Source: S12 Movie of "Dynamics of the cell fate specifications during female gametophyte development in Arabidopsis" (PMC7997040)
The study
The authors culture isolated Arabidopsis thaliana ovules in vitro and film the female gametophyte developing inside them, using fluorescent marker lines, to study when and how its cells (egg, central, two synergids, antipodals) take on their identities. They compare wild type with a mutant lacking the transcription factor MYB98.

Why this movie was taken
It is the wild-type reference for one reporter, SBT4.13pro::SBT4.13–mClover, in which the SBT4.13 protein is fused to the green fluorescent protein mClover and driven by its own upstream region. One living wild-type ovule is shown in a single panel, with fluorescence in grey; brighter means more SBT4.13–mClover. No separate nuclear or membrane marker is named. Spinning-disk confocal, images every 10 min; the paper's images were generally made into maximum-intensity projections. The printed clock is hr:min and runs from −05:10 to 17:50, with a zero point set by the authors. The file has more frames than this interval requires, so some may be repeated. Scale bar 20 µm.

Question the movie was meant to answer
Where and when, if at all, is SBT4.13–mClover detected in the wild-type ovule, and does its signal change in extent, shape or brightness over time?

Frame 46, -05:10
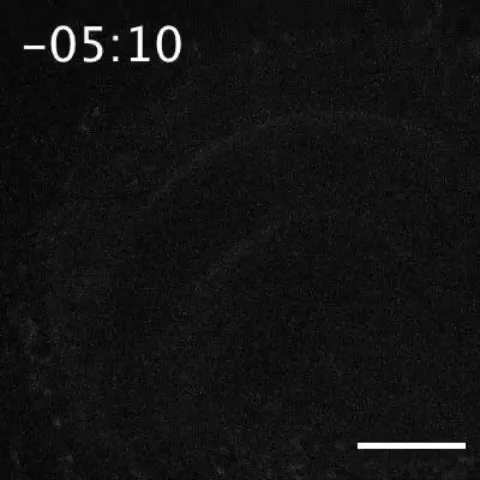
The subject is a living wild-type ovule: sporophytic integuments enclose a female gametophyte, itself descended from one haploid megaspore. In Arabidopsis, three rounds of nuclear division without cytokinesis give an eight-nucleate syncytium. This then cellularizes into an egg cell and two synergids at the micropylar end, a central cell, and three antipodals at the chalazal end. Sister nuclei sharing one cytoplasm must therefore give rise to cells with different jobs: egg and central cell are fertilized, while synergids attract and receive the pollen tube, a programme that depends on MYB98.

SBT4.13 belongs to the subtilisin-like serine proteases, a largely secreted family. Because its mClover fusion runs from its own upstream region, signal requires both promoter activity and protein accumulation, and can reveal when one cell's programme starts and whether it stays confined there.

At this point the gametophyte has no detectable SBT4.13–mClover. Even brightened, the ovule shows only two faint curved lines, probably autofluorescent walls or cuticle at integument boundaries, and weak specks near its edge, with no bright cell inside. The gene is probably still off, or its product below detection. Without a nuclear or membrane marker, I cannot tell whether the gametophyte has cellularized.

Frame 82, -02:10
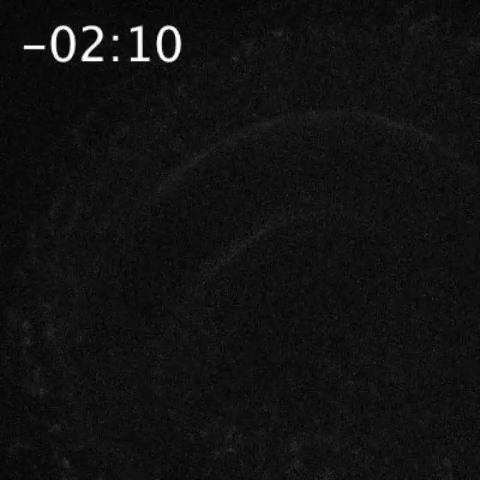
The gametophyte still shows no detectable SBT4.13–mClover after three hours, so the protein has not built up in any of its cells. No cell or patch inside the ovule rises above the background at any point. The silence fits a gene that is not yet switched on, although a little transcript or newly made protein could escape detection, particularly because mClover must fold and mature before it fluoresces.

The two curved lines keep their position and spacing, so the integuments are neither shifting nor growing measurably. The lines look slightly clearer than before. Since they follow tissue boundaries rather than fill a cell, I still read them as wall or cuticle autofluorescence, and a small change in focus could explain the difference. Weak specks at the ovule's edge come and go, probably plastids or other autofluorescent material in surface cells, and are not evidence of reporter expression.

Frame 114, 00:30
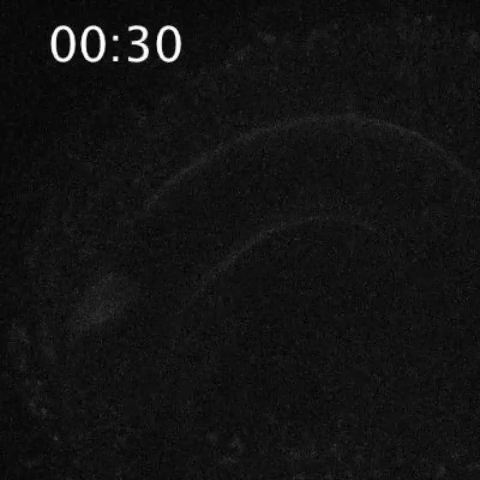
The gametophyte has now begun to accumulate SBT4.13–mClover, in one place only. No signal stands out there at −00:30. A faint patch appears at 00:00, so the authors' zero coincides with its first detection, and by 00:30 it is clearly brighter. The curved lines stay in place, arguing against a cell drifting into focus. Transcription and translation must have started somewhat earlier, because mClover needs time to mature.

The patch lies just beyond the tapering ends of the two lines, which probably flank the gametophyte, and near the ovule's edge. This is probably the micropylar end, where egg cell and synergids form. The rest of the gametophyte remains dark, so expression is already spatially restricted, perhaps as one cell type starts its own programme. The signal is diffuse and elongated, but I cannot say whether it fills one cell or two neighbours, nor whether SBT4.13 is inside cells or being secreted.

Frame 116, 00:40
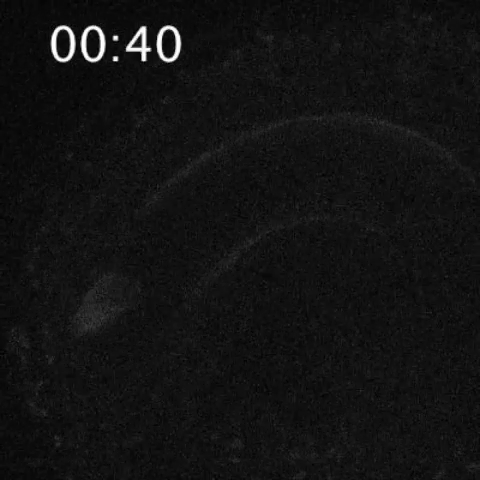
The cell, or pair of cells, at the probable micropylar end is still accumulating SBT4.13–mClover. Its signal is clearly brighter after ten minutes, while the integument lines keep nearly the same position and brightness, so a general rise in exposure is unlikely. This continues the increase that began at 00:00 and suggests that newly made fusion protein is maturing faster than it is lost.

The labelled region now has a clearer outline, narrow toward the ovule's edge and broader toward the gametophyte interior. The signal is stronger in the narrow part and along one side, and weaker within the broad end. A vacuole or nucleus excluding the protein could explain this, as could two overlapping cells with unequal expression. The shape would suit an egg cell or a synergid, and the frame cannot separate them. No other part of the gametophyte shows signal, so expression remains local.

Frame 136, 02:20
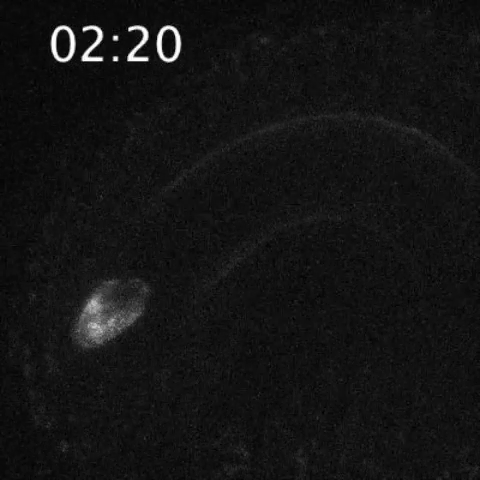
The labelled cell or cells at the probable micropylar end have greatly increased their SBT4.13–mClover. The total signal rises at nearly every ten-minute step, faster after 01:30, to about four times its 00:40 value by 02:20, while the integument lines stay equally faint. Synthesis and mClover maturation therefore still outpace loss. The labelled region keeps its length of about 16–17 µm, so this is accumulation rather than growth, and the rest of the gametophyte remains dark.

The protein is also becoming unevenly distributed. It concentrates in bright patches toward the micropylar end, while a dark space persists in the broad inner end, now bordered by a thin labelled rim. A vacuole surrounded by thin cytoplasm would explain this, and the patches may be ER-rich cytoplasm or secretory compartments handling a protease; an overexpressed SBT4.13–GFP has been reported in internal vesicles, probably ER (PMC7037345). In mature Arabidopsis gametophytes, synergids carry their vacuole at the inner, chalazal end, whereas the egg cell's lies micropylar, so this arrangement leans toward synergid identity. The dark space could instead be a nucleus, however, and overlapping cells remain possible in a projection, so neither identity nor cell number is settled.

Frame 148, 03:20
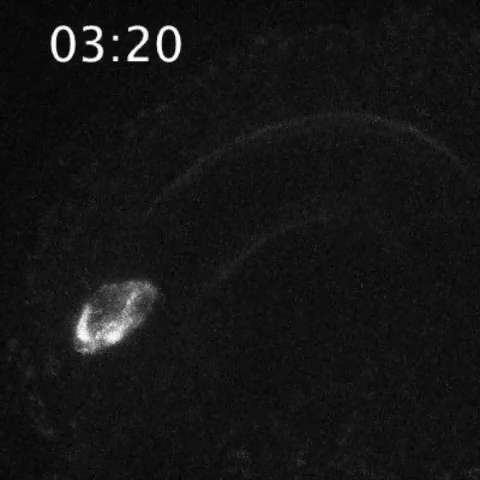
The labelled cell or cells are still accumulating SBT4.13–mClover while their interior reorganizes. The signal strengthens steadily as the integument lines stay faint, and no other part of the gametophyte lights up.

The patchy protein at the micropylar end gathers into a V by 03:00, then opens into a U by 03:20, with bright arms around a dark space that now reaches further toward the micropyle. An enlarging or shifting vacuole would push labelled cytoplasm to the periphery in this way. A bright strand, emerging from about 02:50, separates this space from a smaller dim area toward the inner end. That area may be a nucleus outlined by ER, a second vacuole or part of a neighbouring cell.

My earlier lean toward synergid identity is weakened: a micropylar vacuole with an inner nucleus would suit an egg cell, although the strand could also be a boundary between two cells.

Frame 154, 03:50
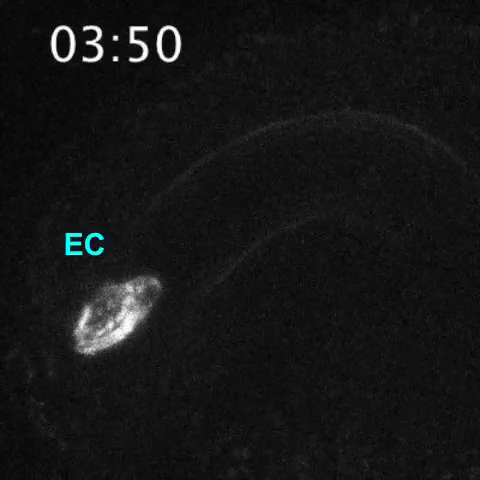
The labelled cell is the egg cell: the authors add "EC" from 03:40, which I read as their identification. This corrects my early lean toward synergid and makes two expressing cells less likely, although the label doesn't show how they decided.

Within it, SBT4.13–mClover is being redistributed while it keeps increasing, by about a quarter in this half hour. The bright micropylar patches merge into a smoother band along one side by 03:30, and by 03:50 fine labelled strands cross or overlie the dark space. This probably reflects cytoplasm and ER moving around and through a vacuole, in minutes. In a projection, though, strands on the cell's near or far surface would look the same.

A small dim area, now more clearly rimmed, occupies the inner end, which bulges slightly. It may be the nucleus, matching the polarity known for mature Arabidopsis egg cells: micropylar vacuole, chalazal nucleus. No other gametophyte cell shows signal, so expression appears confined to the egg cell so far.

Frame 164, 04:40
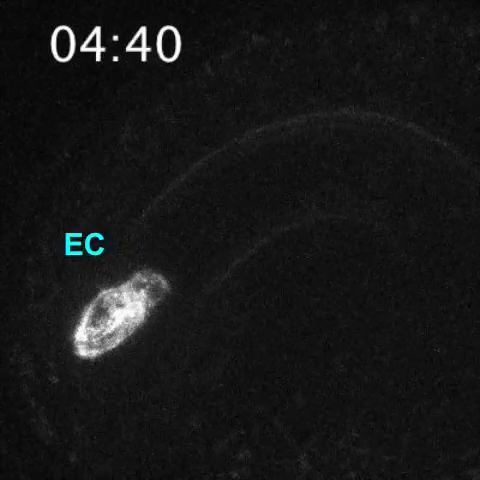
The egg cell is lengthening at both ends and extending its inner end toward the central cell, while still rearranging its cytoplasm. It gains about 1.5 µm in fifty minutes, split almost evenly between the two ends, and the small inner bulge grows into a distinct rounded dome, clearest from 04:20. The dome keeps a thin labelled rim around a dim interior. This would fit a chalazal nucleus outlined by ER, with the nucleus excluding the fusion, and strengthens the polarity suggested earlier. A second vacuole swelling there would look similar, and a turn of the cell could account for part of the lengthening.

In the larger micropylar part, SBT4.13–mClover runs in lengthwise streaks around 04:10, then gathers into a bright central mass by 04:40, with dimmer areas on either side. Cytoplasm is probably shifting across or around the vacuole, perhaps subdividing it. Overall signal rises by about a third, so accumulation is still strong, and no other gametophyte cell shows signal.

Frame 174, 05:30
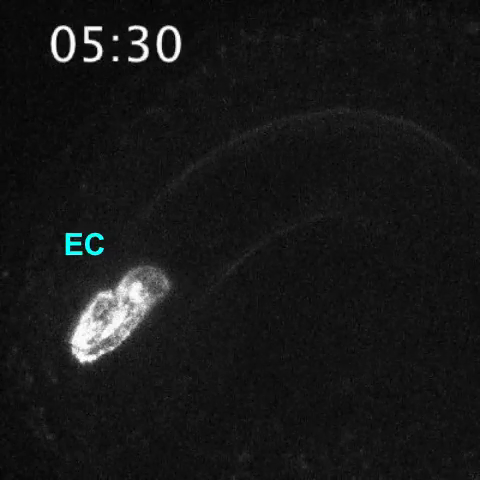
The egg cell's inner end is swelling sideways into a rounder dome, while both ends of the cell still extend by less than 1 µm. From 05:10 a notch deepens on one flank between the dome and the micropylar body. The dome is probably the part of the cell free to bulge into the central cell, with the rest held between the synergids and the embryo sac wall, but those neighbours are unlabelled here. Turgor from an expanding vacuole could drive the swelling, or a turn of the cell could expose more of the dome.

SBT4.13–mClover also shifts toward the dome: a bright lengthwise streak reaches its base by 05:00 and condenses into a compact patch there by 05:20. This may be ER-rich cytoplasm gathered beside the nucleus. The dome itself stays weakly labelled, so a nucleus within it remains plausible but unproven. Signal in the micropylar part strengthens modestly.

At the opposite, chalazal end of the gametophyte, near where antipodals would lie, a very faint patch begins to rise above its surroundings, visible only when consecutive frames are pooled. It could be trace fusion or autofluorescence.

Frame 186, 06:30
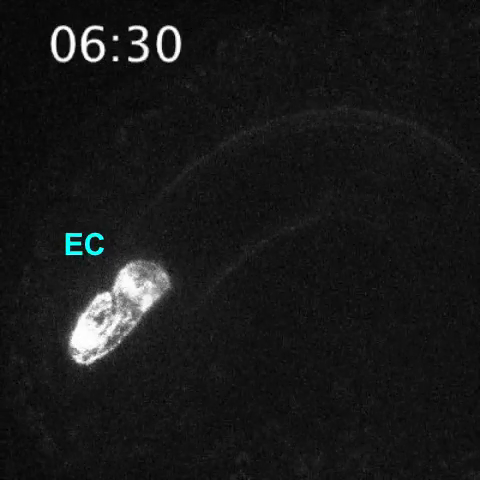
The egg cell is filling its inner end with SBT4.13–mClover: signal in the dome region rises by about 60% in an hour, while the micropylar part, already near saturation, hardly changes. The patch at the base of the dome broadens from about 06:00, and by 06:30 strong signal spans much of the dome, leaving only its tip weaker. Over the same hour the dome widens slightly. Cytoplasm rich in ER is probably collecting around a chalazal nucleus, as expected of a polarized egg cell. This weakens my picture of the dome as mostly nucleus or vacuole under a thin rim, although in a projection cytoplasm above or below could hide either.

In the micropylar part, protein concentrates along one flank from 06:00, while dim gaps open beside the notch and along the other flank. The vacuole probably occupies these gaps, crossed by cytoplasmic strands that rearrange within ten minutes. The two bright regions are now set apart by a dimmer waist, but labelled strands still connect them, consistent with one cell.

The faint patch at the chalazal end has become clearer, at only a few per cent of the egg cell's brightness. No other gametophyte cell shows signal.

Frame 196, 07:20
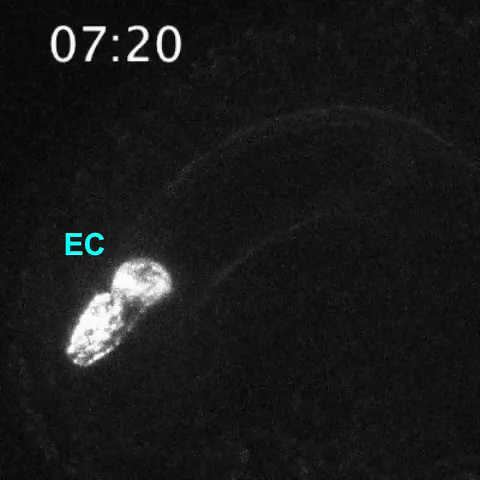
The egg cell is sorting its cytoplasm into two SBT4.13–mClover-rich regions, with a weakly labelled zone opening between them. The dome at its inner end goes from mostly bright at its base to bright almost throughout by 07:20, after dim spots appear in it briefly at 06:40. This supports cytoplasm collecting at the chalazal end, but no steady dark disc marks a nucleus.

In the micropylar part, the protein packs along the notched flank and becomes a coarse mesh with small dark holes, clearest at 06:50 and from 07:10. The mesh could be ER-rich cytoplasm threaded between small vacuoles. From 06:50 a dim wedge spreads below the dome along the opposite flank, leaving only a thin labelled edge, as a large vacuole pressing cytoplasm against the cell surface would do.

The cell's outline hardly changes, so this is mainly internal rearrangement. Near-saturated signal hides any modest further accumulation. The faint chalazal patch persists at a few per cent of the egg cell's brightness. It lies where the authors mark antipodals ("AC") expressing this reporter in a myb98 ovule, so trace antipodal expression is possible here, though autofluorescence is not excluded.

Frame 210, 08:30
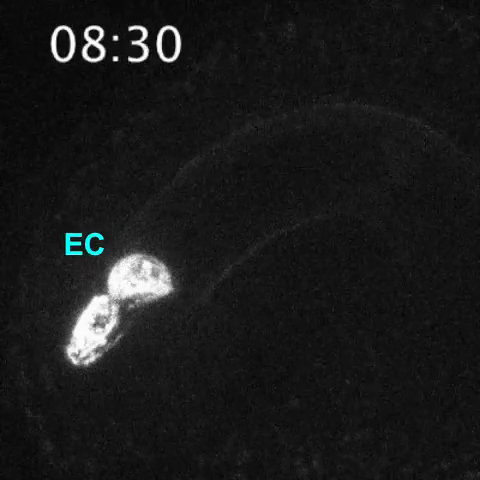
The egg cell is concentrating its SBT4.13–mClover-rich cytoplasm into a chalazal dome and a narrower micropylar mass, separated more sharply by 08:30. The dome broadens slightly, and its base becomes a clean, nearly flat edge, so it ends as a half-disc. A swelling vacuole pressing against the cytoplasm there could flatten it. Small dim spots inside the dome change place, one prominent at 07:40 and several by 08:20, which suits small vacuoles better than a fixed nucleus, so the nucleus remains unlocated.

Along the flank opposite the notch, the labelled edge thins to broken streaks and the dim zone beside it widens, as if peripheral cytoplasm were being stretched or withdrawn. The zone may instead be partly a neighbouring synergid pressing on a narrowing egg cell; without a membrane marker I can't tell. In the micropylar mass, small holes give way to a larger dark one by 08:30, perhaps merging vacuoles. The two masses still meet beside the notch.

The gametophyte itself is probably enlarging: the two integument lines that flank it lie about 20 µm apart, against 19 µm near 04:00. The faint chalazal patch persists; no other gametophyte cell shows signal.

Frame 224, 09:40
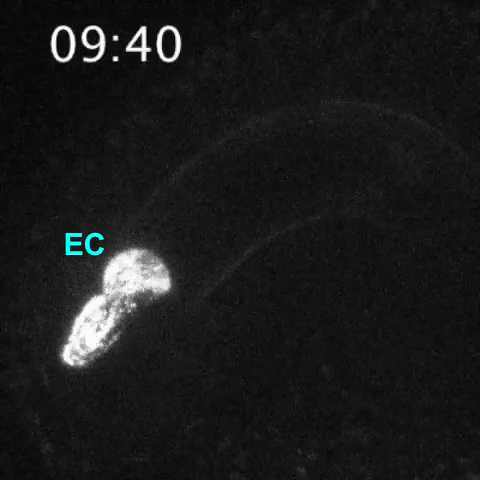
The egg cell keeps its two-part organization while cytoplasm streams and reshapes within it. The large dark hole in the micropylar mass is gone by 08:40, so it was not a lasting product of vacuole merging, as I had suggested. SBT4.13–mClover fills most of that mass by 09:00, then resolves into lengthwise streaks with narrow dark slits, clearest at 09:30. These are probably ER-rich strands running between elongated vacuole lobes, perhaps along actin cables.

The dome's flat base becomes gently arched from 08:50, as a rounded vacuole pressing from below would cause. Labelled strands and specks reappear beneath it by 09:30–09:40, so cytoplasm along that flank is not steadily withdrawing. They favour a vacuole inside the egg cell over an intruding synergid, although overlap in a projection remains possible.

Dim patches in the dome shift without revealing a stable nucleus. The outline changes little, and total signal rises only a few per cent, so accumulation is levelling off. The faint chalazal patch remains, at about 3% of the egg cell's brightness; strong expression is confined to the egg cell.

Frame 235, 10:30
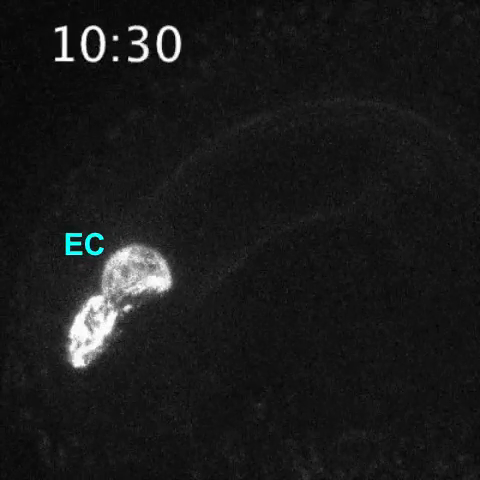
The egg cell is drawing its SBT4.13–mClover-rich cytoplasm away from much of the dome and from the flank opposite the notch. From 09:50 the dome dims on its notch side, leaving a thin labelled rim, while a bright band stays along its base at the far corner. By 10:20–10:30 the dim part looks broad and rounded, crossed by faint strands. A nucleus or vacuole there, with ER-rich cytoplasm pushed to one side, would explain this, but I can't yet choose between them.

The streaks along the flank opposite the notch fade to isolated specks by 10:10, and one bright speck remains under the dome at 10:30. Their return therefore didn't last, which weakens my argument for a vacuole inside the egg cell over a neighbouring synergid. The micropylar mass narrows, and its dark slits open into a wider lengthwise gap, probably a vacuole lobe. The two masses now meet only at a slim neck.

Total signal no longer rises and is slightly lower by 10:30. The faint chalazal patch is unchanged in brightness; no other gametophyte cell shows signal.

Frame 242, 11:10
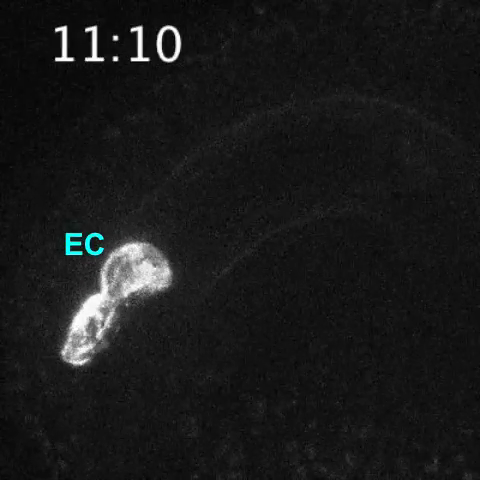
The egg cell keeps its dome-and-neck shape while SBT4.13–mClover-rich cytoplasm moves around more stable dim compartments. In the dome, protein stays concentrated on the side away from the notch, spreading from the far corner into a broad patch by 11:10. The notch side keeps a rounded dim area under a thin rim, clearest at 11:00 and 11:10. It has now recurred for about forty minutes, longer than the earlier shifting spots, so a nucleus or a sizeable vacuole is likelier than passing gaps between strands. Only a nuclear marker would separate them.

The micropylar mass changes faster: it becomes a labelled rim around a mesh at 10:50, then lengthwise streaks, and by 11:10 protein gathers nearer the neck, leaving the outer part dimmer. This suits cytoplasm streaming around vacuole lobes. Specks return along the flank opposite the notch at 10:50–11:00, then mostly fade, so the cell probably still has thin cytoplasm there, or secretory bodies at its surface.

The egg cell's total signal is now falling, by about 9% in these forty minutes, mostly from the micropylar half; loss or bleaching has begun to exceed fresh accumulation. Only the faint chalazal patch shows signal elsewhere.

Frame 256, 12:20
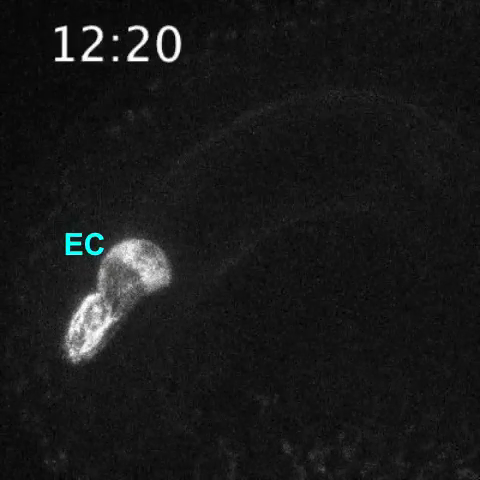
The egg cell is gathering its SBT4.13–mClover-rich cytoplasm into a chalazal cap, while a weakly labelled compartment expands between that cap and the micropylar mass. The dim area on the dome's notch side persists and grows, and by 12:20 it reaches from the notch through the neck, with the brighter cytoplasm curved over its inner side. This growth favours a large vacuole over a nucleus alone, and the nucleus may lie within the cap. In a wild-type egg cell that the authors filmed with mitochondrial and nuclear markers, the nucleus sits in such a cap, with unlabelled space on its micropylar side. Weak signal over the compartment probably comes from thin cytoplasm around it, though some fusion inside the vacuole is possible.

From 11:50 faint label also fills the space under the dome, and by 12:20 the sharp base has become a smooth taper. This again favours egg-cell volume there over an intruding synergid.

The micropylar mass shifts from densely filled to a bright rim around a darker mesh. Total signal keeps falling, by about 15%, so loss, bleaching or slight defocus now outweighs synthesis. The gametophyte keeps widening, its flanking lines now about 22 µm apart, and the faint chalazal patch has moved about 10 µm toward the chalaza since 05:00.

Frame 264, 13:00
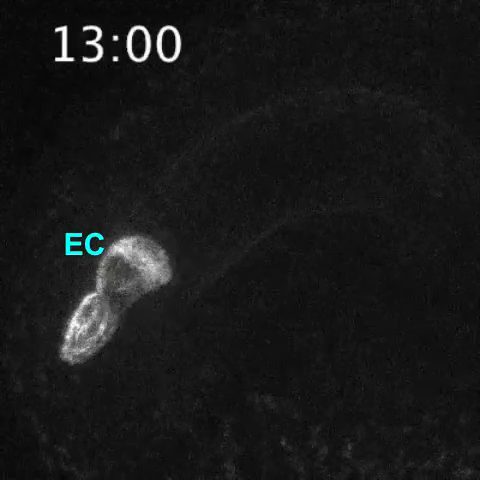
The egg cell is holding its large dim compartment in place under the chalazal cap, while cytoplasm in its micropylar half keeps rearranging. The compartment stops growing: at 12:30 it looks rounder, with labelled strands along its lower side, and by 13:00 it is enclosed by a clear rim on the notch side and diffuse label below. It has outlasted many rearrangements elsewhere, which still suits a vacuole, though a nucleus at its edge or in the cap could be hidden.

In the micropylar half, patchy SBT4.13–mClover gives way to a rim around a central dark hole at 12:40, then to fine lengthwise, nested streaks by 13:00. These are probably ER-rich strands streaming around shifting vacuole lobes.

Total signal falls by about a fifth in forty minutes, in both halves but more in the micropylar one, so protein merely moving between them cannot explain it. One integument line is now slightly clearer, so a general loss of focus is less convincing; bleaching, reduced synthesis, turnover or secretion remain possible. Apart from the faint chalazal patch, no other gametophyte cell shows signal.

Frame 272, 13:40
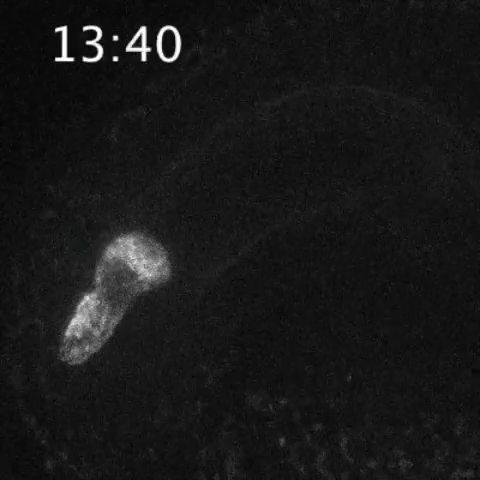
The egg cell keeps its large dim compartment under the chalazal cap while its micropylar cytoplasm is rebuilt almost every ten minutes. There, SBT4.13–mClover clumps near the notched flank at 13:10, then outlines two rounded dark holes separated by a bright bridge at 13:20. The holes shrink into a mesh by 13:30, and by 13:40 label broadly fills the notched flank, leaving a dimmer, spotted tip. The two holes look like vacuole lobes with a cytoplasmic strand between them, but such quick loss suggests that streaming covers or reshapes them rather than lasting division or fusion.

The compartment's edge shifts slightly, yet its position holds, still favouring a vacuole. Faint label now runs continuously along the flank opposite the notch, joining cap to micropylar half through a broader neck, as expected for one cell with thin peripheral cytoplasm.

Total signal falls by about another tenth, in the cap as well as the micropylar half; bleaching, turnover, secretion or reduced synthesis remain possible. The faint chalazal patch persists, and no other gametophyte cell shows signal.

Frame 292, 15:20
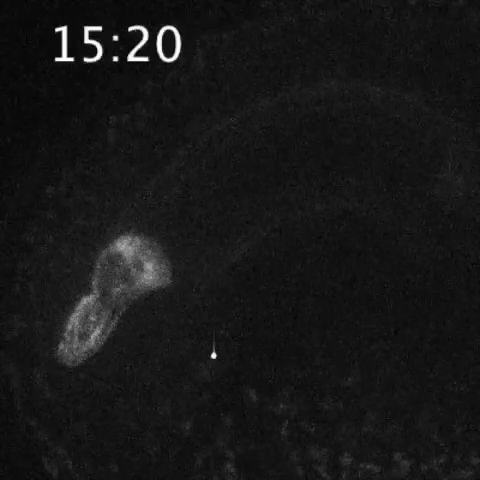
The egg cell now holds less fluorescent SBT4.13–mClover in both halves, about a quarter less than at 13:40, while its two-part shape stays almost fixed. The integument lines stay about equally faint, so the cell's dimming isn't simply lower exposure. Fresh synthesis probably no longer offsets protein turnover, secretion or mClover bleaching, though the movie can't separate these.

The chalazal cap loses its even brightness: by 14:10 label splits into patches near the tip and at the far corner, and by 15:20 these are again separated by dimmer cytoplasm. The large compartment is partly covered by label at 14:10, then spreads up the notch side beneath a thin rim. Its persistence still favours a vacuole, but the nucleus remains unlocated.

In the micropylar half, the coarse mesh becomes nested lengthwise strands around a slender dark core, clear at 14:40, blurred at 15:00 and back at 15:20. This probably reflects ER-rich cytoplasm streaming around a vacuole lobe. The isolated bright speck at 15:20 lies outside the egg cell and is probably a detector artefact.

The chalazal patch brightens as the egg cell dims, becoming compact and reaching about a tenth of its brightness around 15:00. Weak antipodal expression would fit, but antipodal or nearby autofluorescence could look the same.

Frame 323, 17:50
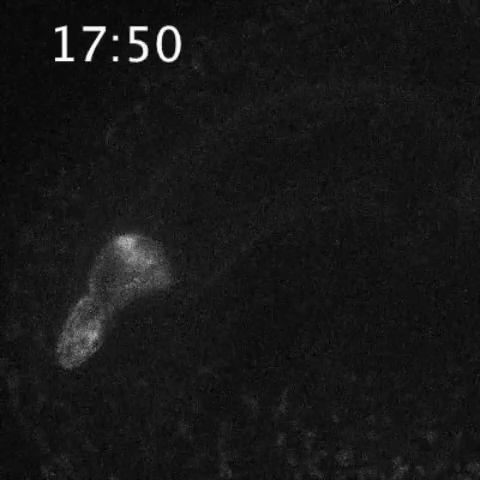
The egg cell keeps its cap, neck and micropylar body to the end of the movie, still moving cytoplasm around a persistent large compartment. That compartment is a sharply bounded, rounded dim area on the notch side from 15:40 to 16:30. Label partly veils it at 17:00, it clears by 17:30 and is veiled again at 17:50. Its persistence still favours a vacuole with cytoplasm passing over it, but the nucleus was never identified.

By 17:50 SBT4.13–mClover is brightest near the cap's tip, leaving the far corner dimmer. The micropylar half alternates between strands, mesh and small holes, ending with a bright patch away from the notch, probably ER-rich cytoplasm. The fall in total signal stops at about 16:10, and the egg cell then holds roughly a third of its maximum. Remaining synthesis may now balance loss, since bleaching alone would be expected to continue.

The only other candidate signal is the faint chalazal patch, brightest near 15:00–16:00 and slightly dimmer by the end. Strong accumulation is therefore egg-cell-specific from its first appearance at 00:00: it rises for about nine hours, falls from about 10:20, then levels off.

